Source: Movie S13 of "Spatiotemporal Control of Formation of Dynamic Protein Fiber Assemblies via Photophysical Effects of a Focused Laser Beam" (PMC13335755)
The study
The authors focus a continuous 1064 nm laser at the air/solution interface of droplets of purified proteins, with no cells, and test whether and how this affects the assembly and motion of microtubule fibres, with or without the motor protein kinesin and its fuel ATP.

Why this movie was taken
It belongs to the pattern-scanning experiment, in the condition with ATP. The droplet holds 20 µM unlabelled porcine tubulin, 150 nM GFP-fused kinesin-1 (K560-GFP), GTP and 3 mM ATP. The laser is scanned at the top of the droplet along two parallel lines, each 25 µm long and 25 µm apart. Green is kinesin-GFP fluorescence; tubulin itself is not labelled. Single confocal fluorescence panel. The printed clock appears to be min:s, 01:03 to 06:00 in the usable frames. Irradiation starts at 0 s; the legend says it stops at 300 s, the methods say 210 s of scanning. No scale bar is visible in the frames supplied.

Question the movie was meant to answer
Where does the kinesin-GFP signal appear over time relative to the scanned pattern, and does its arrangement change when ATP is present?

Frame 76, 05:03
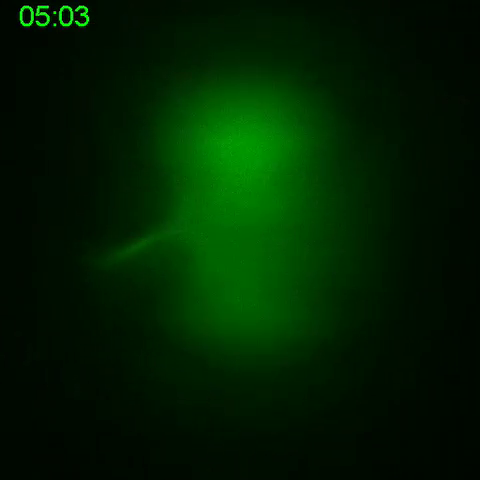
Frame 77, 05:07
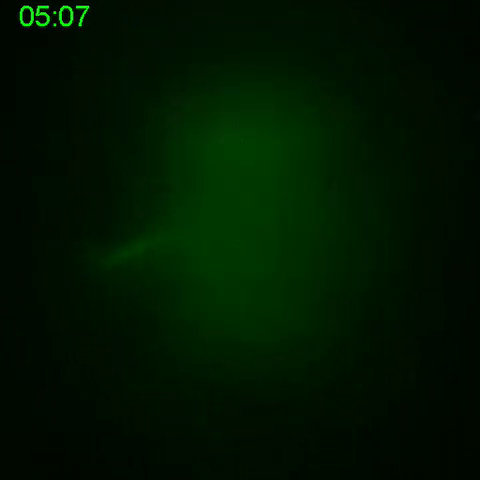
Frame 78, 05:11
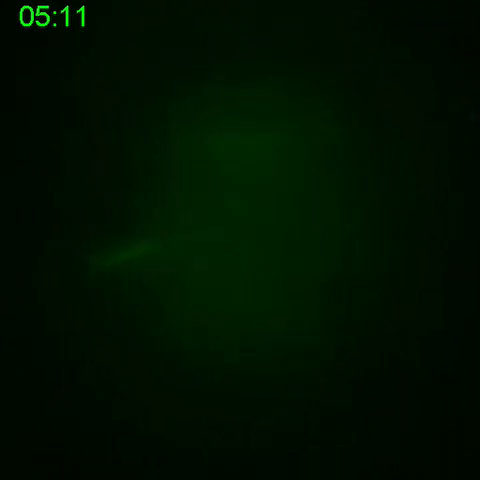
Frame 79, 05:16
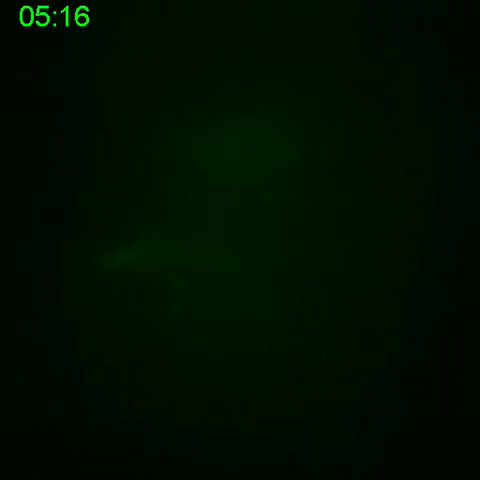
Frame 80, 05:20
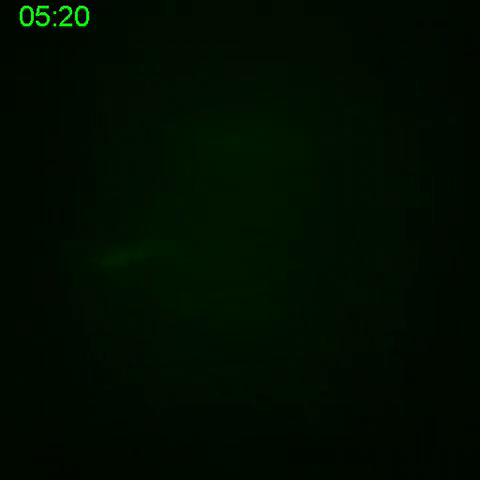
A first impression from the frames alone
The fibre swings flatter within about 15–20 s of shut-off, with its bend side dropping. Seen in frames: at 05:03 to 05:11 the visible limb slopes at roughly 25 degrees to the scan lines. By 05:20 to 05:25 it slopes at only about 10 degrees, while its outer end hardly moves. The end nearest the bend therefore shifts toward the lower line by an estimated few micrometres, if the lines are 25 µm apart. The notes report that S12 shows the rod flat through 06:00. Inference: the bend was held up under load by laser heating, flow or trapping, or by motors attached to the fans of fibres, and that load relaxes over seconds after irradiation. Falling kinesin occupancy over the same seconds makes loss of motor crosslinks or motor tension another possibility. The delay relative to the near-instant core collapse suggests slow network relaxation rather than an optical jump.

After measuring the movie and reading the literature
Bent fibre swings as fibre mat swells after laser-off
In the one movie pair that shows a hooked microtubule fibre, switching the laser off makes the whole fibre mat swell, which carries the fibre's bend down by about 3 µm while its free end hardly moves, so the free limb swings from about 24 to about 8–13 degrees.

Limits first. This is one hooked fibre in one assembly, seen in two channels. There is no z-stack and no laser-interruption test, so tilt is not excluded and elasticity is not tested.

The swing is real. In the kinesin channel (S13) the outer limb, measured over a fixed stretch, slopes at 24° in the last laser-on frame, 22° at 05:07, 16° at 05:11, 12° at 05:20 and 8° at 05:25, while its outer end stays within about 3 px. Because the limb fades at the same time, I pasted the pre-shut-off limb at falling brightness onto late backgrounds: the fit returned 18–26°, never the measured 8–12°. The transmission channel (S12) shows the rod turning from about 22° to 13° by 05:29 and the bend dropping 15–19 px, about 2.4–3.1 µm. The two channels disagree on the final angle. The exact onset is also uncertain, because focus changes in the first frame after shut-off; it lies within about 13 s, and a delay relative to core collapse is neither shown nor excluded.

The fibre does not move alone. At laser-off the mat swells: strain rises from 0.5–1.4% to about 3% per 4.4 s frame, then falls to 0.3% by 06:00. Around the bend, downward motion is graded, 7 px just above it, 11 px at it, 17 px just below and about 30 px further down, against 1–5 px at the outer end, while the far upper fans move up. The bend moves as its neighbours do, and a rod whose other end lags must turn. Rigid drift does not fit before about 05:40, when a common shift begins.

The mat without ATP (S10), which has no hook, also jumps, from 0.1–0.6% to 2.2%: 2 of 2 mats. So ATP is not needed for the release. I first wrote that ATP makes it larger; the numbers do not support this. The rise above baseline is about 2 points in both, the ATP mat decays more slowly at first, but is the slower of the two by 06:00. Kinesin is present in both, so passive crosslink loss, cooling, flow and optical release all remain open causes.

The paper already attributes laser-off deformation of single-focus aggregates to elastic release from optical forces. Fig. 5b shows the sloped and flatter rod at 300 and 360 s without comment. Opto-kinesin networks straighten partly on deactivation with an elastic time of 17±9.8 s. What remains new is a measured example, of modest interest.

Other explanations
1. Fading or a different part of the limb in focus: about 3%. Against: fading control never fell below 17.9°; S12 shows the bend moving.
2. Whole-field drift: under 5% for f75–82. Against: opposite vertical motions and a graded field. For, later only: a common downward shift of about 1.5 px/frame after about 05:40, so late positions are not used.
3. Tilt or focus change: 25% as contributor, about 8% as main cause. For: texture and focus change at f75–76 in S12 (texture SD 8.9 to 10.5), and the authors report focus changes on release for Fig. 3. Against: in-plane motion continues for over 20 s with neighbours coherent.
4. Loss of motor crosslinks or motor tension local to the bundle: about 10% as main cause. For: kinesin core signal falls 164 to 16 over the same frames. Against: the mat without ATP also jumps; neighbours move as much as the rod. Without ATP kinesin is still present and its signal also falls (S11), so loss of passive crosslinks is not excluded.
5. Cooling, depolymerisation or flow change: about 15% as contributor; untested.
6. Thermal-lens magnification change: unlikely, because strain lasts over 30 s and is not uniform.

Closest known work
PMC13335755 (source, opened): states elastic release at laser-off and continued expansion with ATP for single-focus aggregates; does not describe the post-off swing or swelling in the scanned pattern.
PMC10165807 (opened), nearest outside paper: opto-kinesin microtubule networks whose bundles 'straightened slightly' on deactivation, with elastic relaxation time 17±9.8 s and motor unbinding 17±5.5 s. Same: bent bundles flatten over roughly 10–20 s after light is removed. Differs: light controlled motor clustering there; here a trapping, heating laser is removed and ATP remains.
PMC9730755 (opened): active bending of kinesin-driven bundles; no laser-off recoil in the passages read.
PMC4728446 (abstract only, not opened): laser cutting of spindle fibres to read load.
Left as new: the measured swing of one bundle carried by a swelling mat, and the strain time course in the scanned pattern with and without ATP.

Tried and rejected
Went against my first reading: (a) 'no delay' withdrawn, since focus changes at f75–76 and the S13 angle is within error until f78; (b) 'ATP makes the release larger' withdrawn: increments above baseline are about 2 points per frame in both mats, and by f87–88 the ATP mat swells more slowly (0.3–0.5%) than the no-ATP mat (0.65–0.8%); (c) the outer end is not exactly fixed, local tiles move 1–5 px; (d) S12 and S13 disagree on the final angle (13° against 8°).
Technical: whole-ridge S13 fit mixes bend and limb; a check gave no output; the second template (f80) gave 5–12° at f69–75 where the limb is plainly steep, so it was rejected; strains at f75–76 and f82–84 have few tiles; S7 not trackable at shut-off. Five literature searches found no report of this swing, which is weak evidence of absence.

